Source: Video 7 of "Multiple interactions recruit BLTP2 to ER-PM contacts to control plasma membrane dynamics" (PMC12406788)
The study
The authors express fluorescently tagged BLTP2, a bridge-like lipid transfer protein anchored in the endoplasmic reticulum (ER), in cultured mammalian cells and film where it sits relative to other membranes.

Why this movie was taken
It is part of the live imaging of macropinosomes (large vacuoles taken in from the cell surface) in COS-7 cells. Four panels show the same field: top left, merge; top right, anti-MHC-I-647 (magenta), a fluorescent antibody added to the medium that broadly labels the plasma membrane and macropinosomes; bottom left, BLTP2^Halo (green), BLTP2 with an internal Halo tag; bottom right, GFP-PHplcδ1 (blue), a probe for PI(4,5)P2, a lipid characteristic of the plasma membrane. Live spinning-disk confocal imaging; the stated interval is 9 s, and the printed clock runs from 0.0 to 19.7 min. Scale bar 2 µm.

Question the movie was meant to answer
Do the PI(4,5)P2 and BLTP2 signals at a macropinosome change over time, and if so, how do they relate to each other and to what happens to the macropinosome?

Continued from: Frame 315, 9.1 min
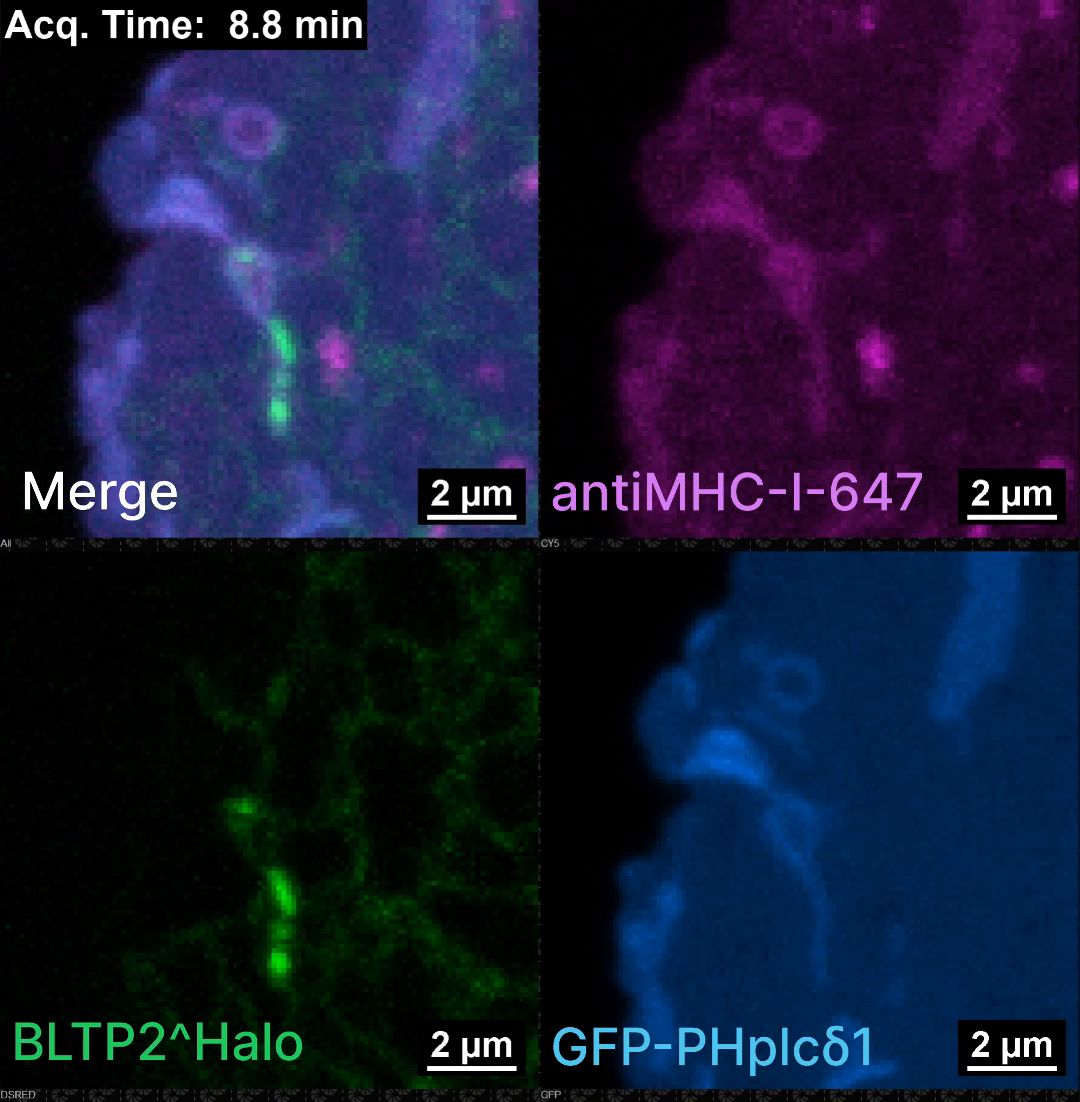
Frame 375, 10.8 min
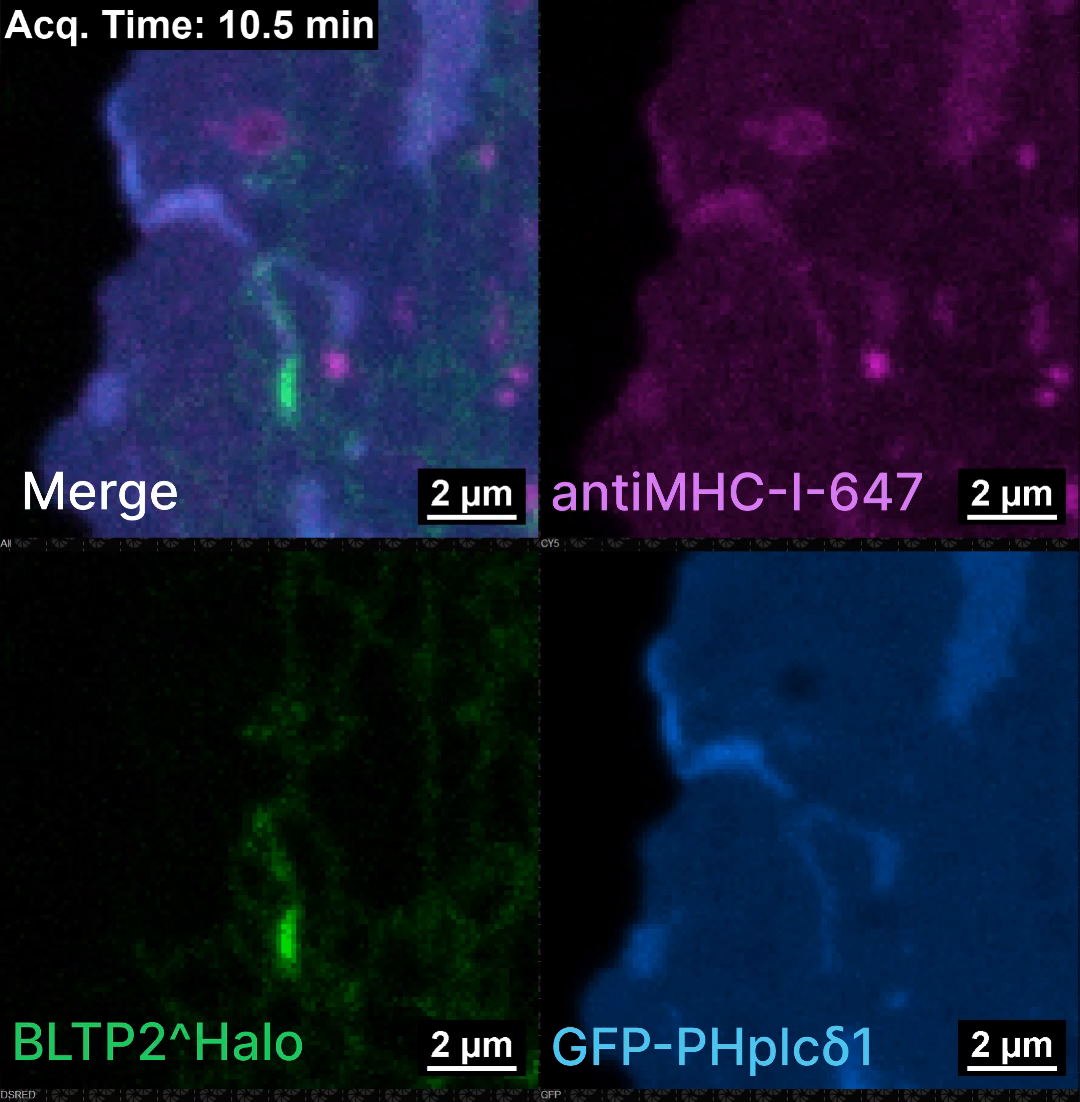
The lower macropinosome has finished collapsing into tubules that still carry plasma-membrane markers. By 9.2 min (printed clock) its shrinking funnel puts out a second tubule, positive for PHplcδ1 and anti-MHC-I. By about 9.9 min the body is little more than the branch point of the two. The branch point appears continuous with the fold at the margin, which further favours fusion with the surface, with fluid escaping as the membrane is retained.

BLTP2 stays selective. Its segments on the first tubule merge, then shorten to one bright distal stretch by 10.5 min, while the second tubule shows no enrichment more than a minute after appearing. Neither PI(4,5)P2 nor tubular shape therefore seems sufficient; an adaptor, membrane age or local ER access could decide.

The upper vacuole loses PI(4,5)P2 again: its PHplcđ1 ring declines slowly from 9 min, then fades between about 9.9 and 10.4 min, leaving a dark lumen inside persistent MHC-I. It has not reinflated, stays near 0.75 µm across, and gains no BLTP2 coat. A brief surface connection that closed again, letting phosphatases remove the new lipid, would explain this.

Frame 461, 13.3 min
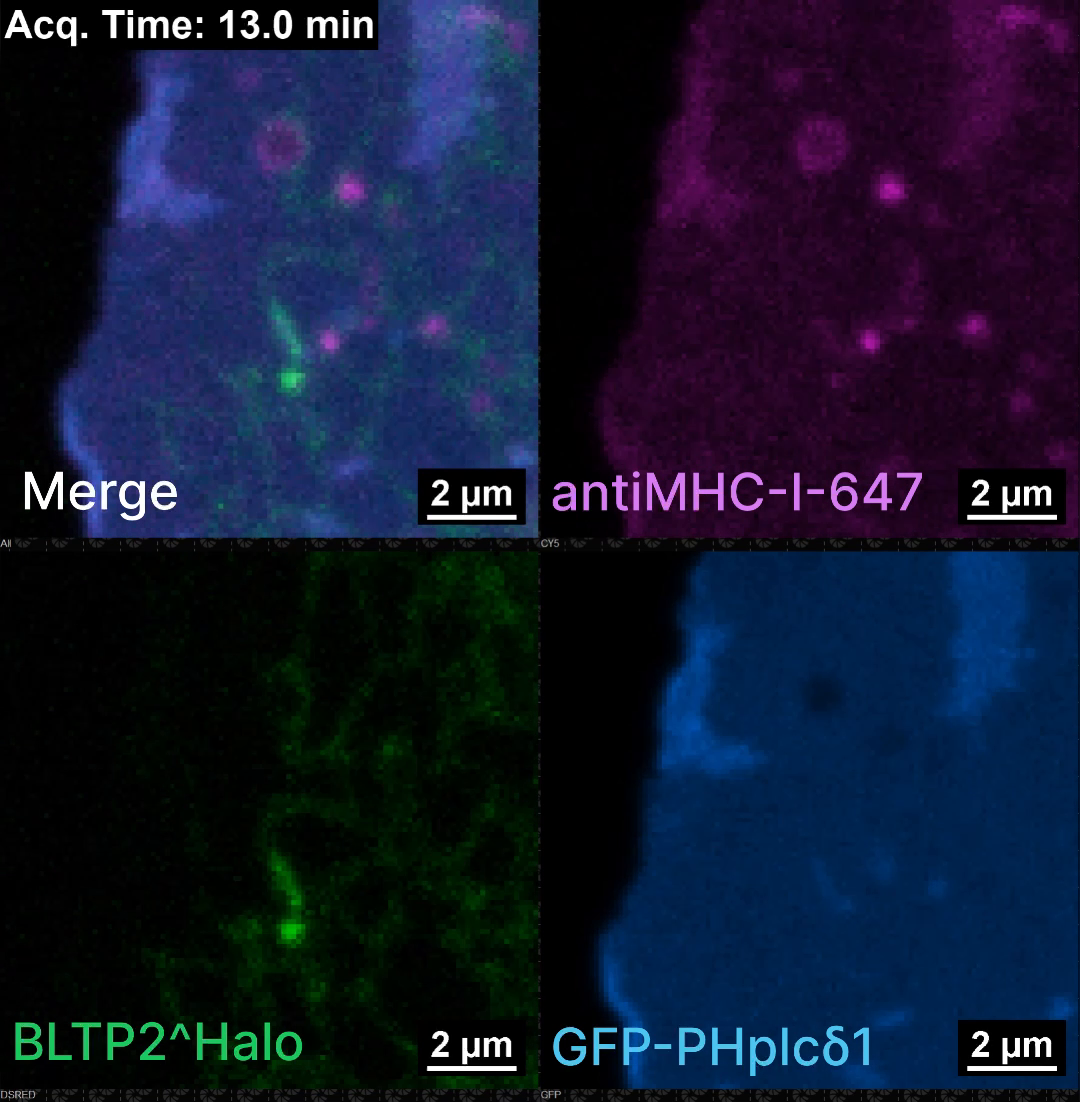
The collapsed macropinosome's tubules are now losing PI(4,5)P2, and their BLTP2 coat shrinks with it. Between 10.5 and 11.0 min (printed clock) the marginal fold draws back, leaving no visible link to the tubules. Their PHplcδ1, a clear Y until 11.8 min, then fades to faint fragments by 13.0 min. The tubules probably separated from the surface, letting phosphatases outpace lipid supply, although thinning or tilting out of the optical plane could contribute. The order, link lost first and lipid later, is what a lost surface connection would give, though overlap alone could have made the fold look continuous.

BLTP2 shortens from a bright distal rod to a spot, with a dimmer strand above it. The strand still coincides with faint PHplcδ1, but the spot has almost none, so BLTP2 may outlast most of the PI(4,5)P2. The second tubule never visibly gains BLTP2.

The upper vacuole stays round, MHC-I-positive and PHplcδ1-negative, with ER strands against it but no BLTP2 coat. At the margin, a PHplcδ1-rich loop forms by 11.8 min but flattens into a patch, probably an abortive ruffle cup.

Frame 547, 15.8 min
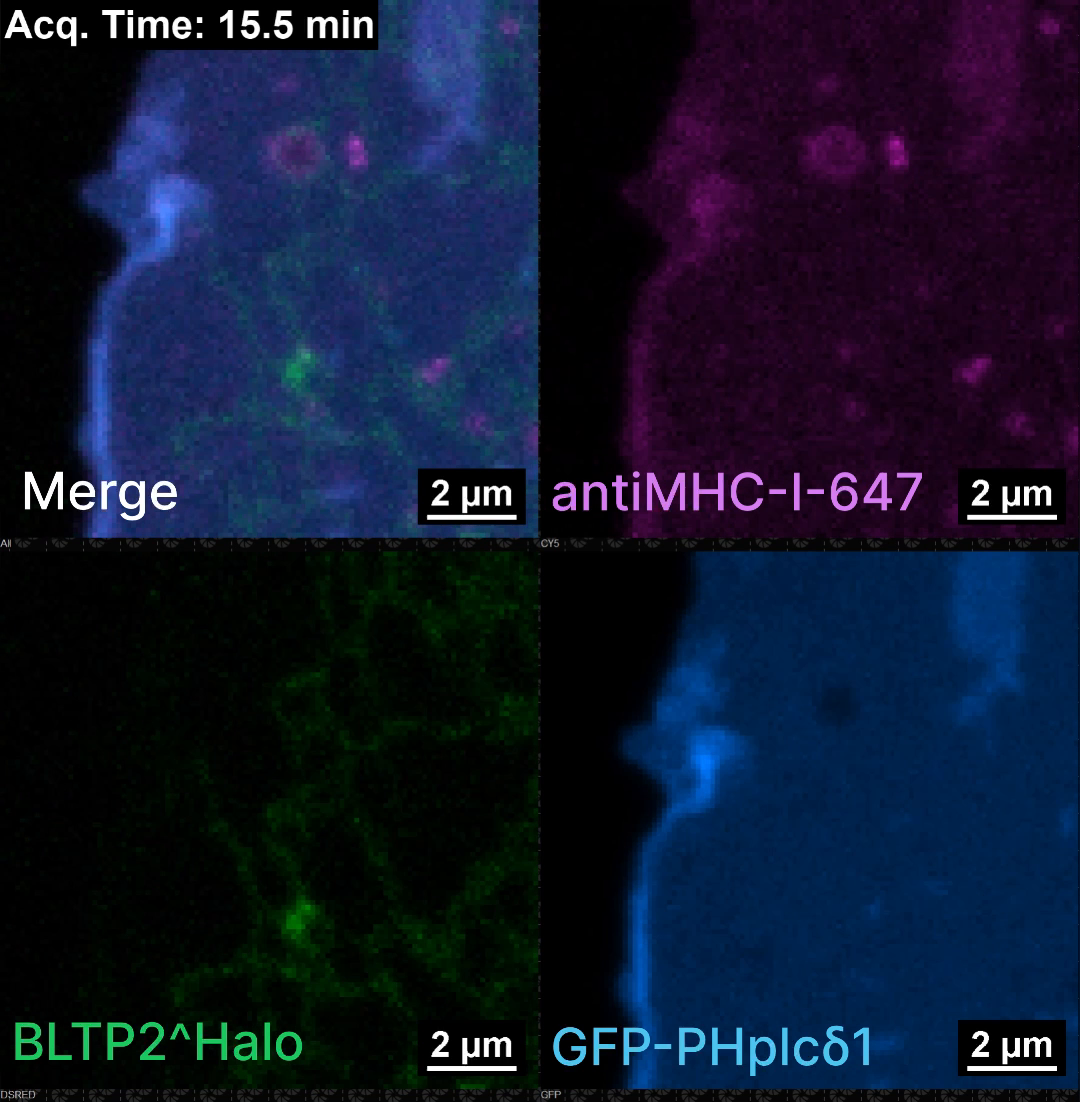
Most of the tubule's BLTP2 coat is leaving after its PI(4,5)P2 has largely gone, which strengthens the suspicion that recruitment outlasts the lipid. The distal spot and its strand persist at 13.3 min (printed clock), then collapse by 13.9 min into one clump about 1 µm long. The clump stays bright until about 14.5 min, then loses roughly a third of its peak brightness by 15.5 min, ending at an ER junction. PHplcδ1 shows no tubule there after about 13.8 min, only a weak speck beside the clump at the end. BLTP2 probably releases slowly as its membrane partner shrinks or loses identity, though a little PI(4,5)P2 could hide under the cytosolic probe.

The upper vacuole remains PHplcδ1-negative and MHC-I-positive. From about 13.3 min the ER closes around it in a thin BLTP2-bearing loop, as it did earlier around the lower vacuole, and again the loop is no brighter than ordinary ER. ER wrapping of a PI(4,5)P2-poor vacuole therefore does not by itself concentrate BLTP2. An MHC-I body that lay beside the tubule appears to move about 4 µm to this vacuole's side, probably an endosome on microtubules; fusion is not visible.

At the margin, PHplcδ1-rich folds form loops, then push out a lobe by 15.0 min: active ruffling, but no new macropinosome separates.

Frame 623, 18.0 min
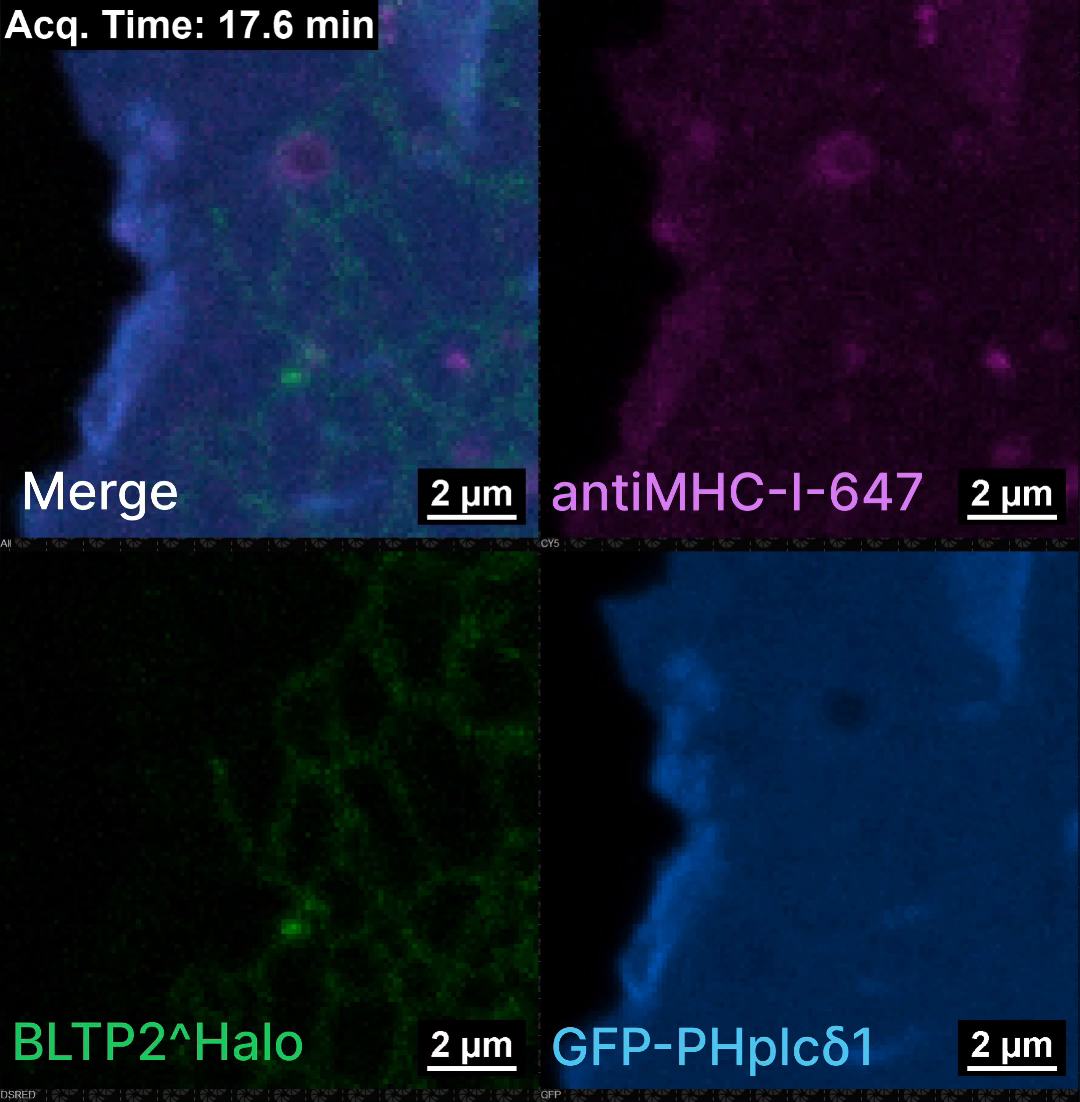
The BLTP2 left from the collapsed macropinosome has stopped shrinking quickly and persists as a small focus on the ER for two more minutes. Between 15.5 and 17.6 min (printed clock) it tightens into a bright spot with a dimmer neighbour, staying brighter than other ER junctions. A faint anti-MHC-I dot stays at that neighbour while the nearby PHplcδ1 speck is lost. A remnant of macropinosome membrane is therefore probably still there, holding an ER contact without detectable PI(4,5)P2.

The upper vacuole remains MHC-I-positive and PHplcδ1-negative. A BLTP2-bearing ER loop still surrounds it without becoming brighter than the rest of the network. The MHC-I body beside it moves about and ends farther away, so they probably did not fuse.

At the margin, a lobe balloons out by 16.1 min beside a PHplcδ1-rich loop, but both collapse into folds without releasing a vacuole. Lamellae then spread above and below, the lower one beyond the old PHplcδ1-rich edge, probably through renewed actin-driven protrusion.

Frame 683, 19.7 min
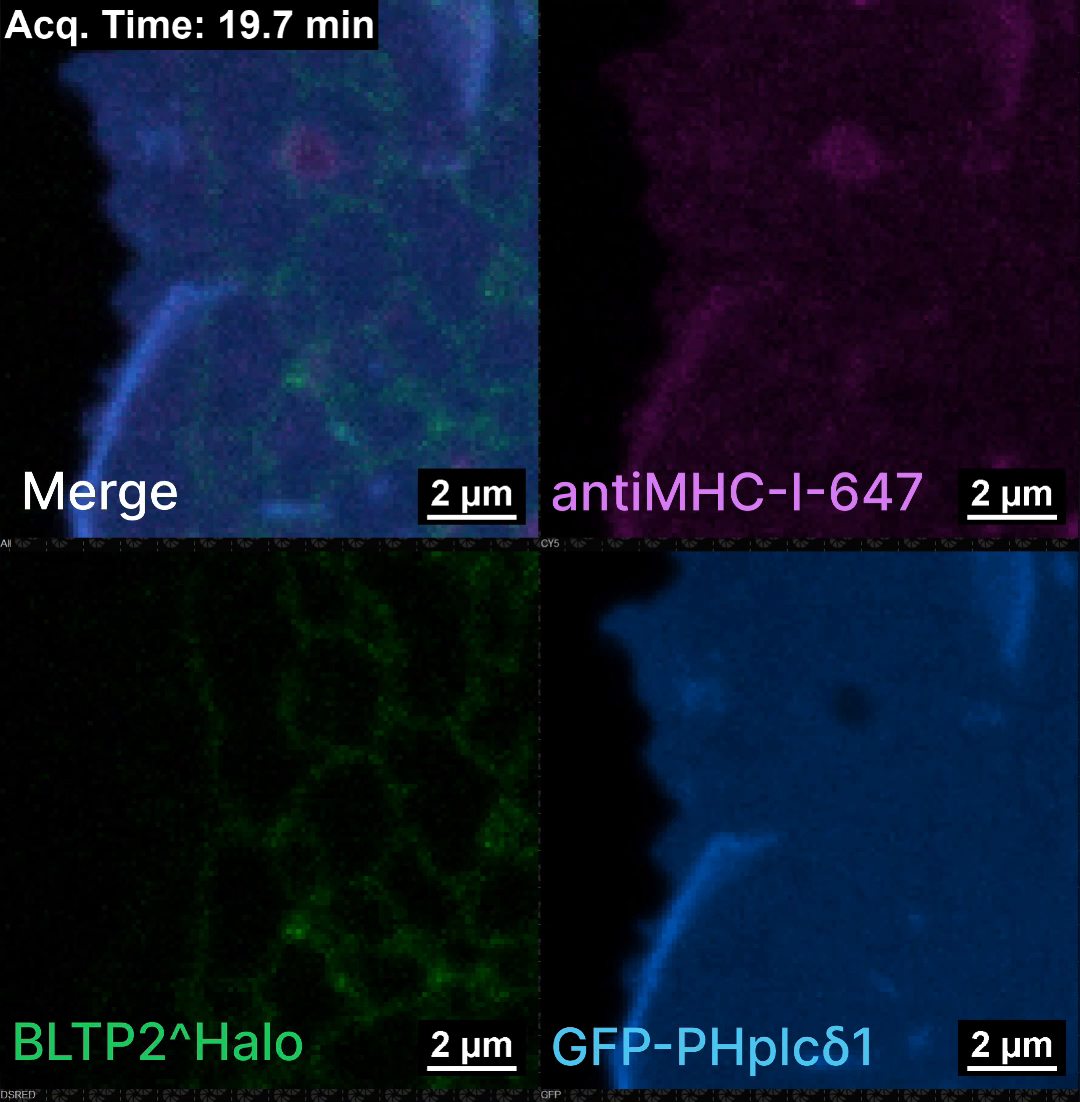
The BLTP2 contact left by the collapsed macropinosome weakens a little but lasts to the end. Its focus stays at the same ER junction, loses perhaps a fifth of its brightness after 17.6 min, mostly by about 18.5 min, and at 19.7 min is still brighter than other ER junctions. No PHplcδ1 is detectable at it. The anti-MHC-I dot beside it becomes hard to distinguish, but MHC-I has dimmed across the whole cell through bleaching, so the remnant may persist unseen. A lasting contact therefore fits better than complete release. A short PHplcδ1 streak comes to lie along a neighbouring BLTP2-bearing strand, perhaps a new contact, though it could be overlap.

The upper vacuole ends PHplcδ1-negative and MHC-I-positive; the ER loop around it widens away from its surface, again without a BLTP2 coat. Together, the two vacuoles suggest that regained PI(4,5)P2 precedes BLTP2 recruitment but is not sufficient for it, and that most BLTP2 leaves after the lipid falls.

At the margin, a lamella fills the notch beyond the PHplcδ1-rich ridge, whose end curves inward, leaving the ridge as a probable dorsal fold. An ER strand now runs parallel to this edge, extending the network into the spreading margin.

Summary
Macropinosomes start as plasma membrane rich in PI(4,5)P2, and ER-anchored BLTP2 can contact them, probably to move lipid. At 0.0 min two vacuoles at this COS-7 margin carry PHplcδ1 and anti-MHC-I, without a BLTP2 coat. The lower one loses PHplcδ1 from about 2 min, nearly completely by 4.3 min, while MHC-I persists. A thin BLTP2-bearing ER outline appears by 4.7–5.1 min, no brighter than nearby ER. PHplcδ1 returns within one 9 s step at 5.6 min; the vacuole then shrinks and tubulates, and BLTP2 brightens on its tubule from 5.9 min, with its coat longest at about 7.4 min. By 9.9 min only tubules remain, probably after fusion with the surface, although no opening is visible. Their link to the marginal fold is lost by 11.0 min and their PHplcδ1 fades from 11.8 to 13.0 min. BLTP2 shrinks to a clump by 13.9 min and a small, lasting ER focus by 19.7 min.

The upper vacuole loses PHplcδ1 between 5.1 and 6.1 min, regains it by 8.4 min while shrinking from about 1.0 to 0.75 µm, and loses it again by 10.4 min. It survives to the end. ER wraps it from about 13.3 min, but BLTP2 never concentrates there.

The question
Largely yes, for order. Both signals change. On the lower macropinosome, PI(4,5)P2 is lost (by 4.3 min), returns (5.6 min), and BLTP2 accumulation starts about 20 s later as the vacuole shrinks and tubulates. BLTP2 declines after PI(4,5)P2 fades (11.8–13.9 min). Accumulation thus accompanies PI(4,5)P2 return and collapse, probably fusion back with the plasma membrane. PI(4,5)P2 alone seems insufficient: both vacuoles have it uncoated at 0.0–2.0 min, and the upper one's return at 8.4–9.8 min brings only partial deflation and no coat. ER wrapping alone is also insufficient: loops around both PI(4,5)P2-poor vacuoles stay at ordinary ER brightness. Only one vacuole recruits BLTP2 strongly, and nothing is perturbed, so the movie shows order and association, not cause.

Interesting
1. PI(4,5)P2 returns to both vacuoles in seconds but takes minutes to disappear, and both shrink as it returns, one completely and one partly. This suggests opening to the surface, transient for the upper vacuole. The kinetics are fairly certain, the opening is inferred; a related movie of the study shows a plasma-membrane dye entering a vacuole soon after such a return. Test: a membrane-impermeant quencher or lumenal dextran to detect openings, with acute inhibition of PIP5 kinases.

2. BLTP2 coats one tubule but not its PHplcδ1-positive sibling (10.5 min). An adaptor, membrane age or ER access could decide. The asymmetry is clear, but it is a single case. Test: image candidate adaptors and a separate ER marker with BLTP2, then deplete the adaptors.

3. A BLTP2 focus outlasts detectable PI(4,5)P2 by about six minutes (13.8–19.7 min), remaining brighter than other ER junctions. It may be a lingering contact on a membrane remnant. A related movie also leaves a BLTP2 spot for minutes after a vacuole collapses. Confidence is moderate: weak PHplcδ1 could hide under cytosolic probe, and MHC-I bleaching makes the remnant's late fate uncertain. Test: acutely deplete PI(4,5)P2 with a recruitable phosphatase and measure BLTP2 release, with correlative electron microscopy of the focus.

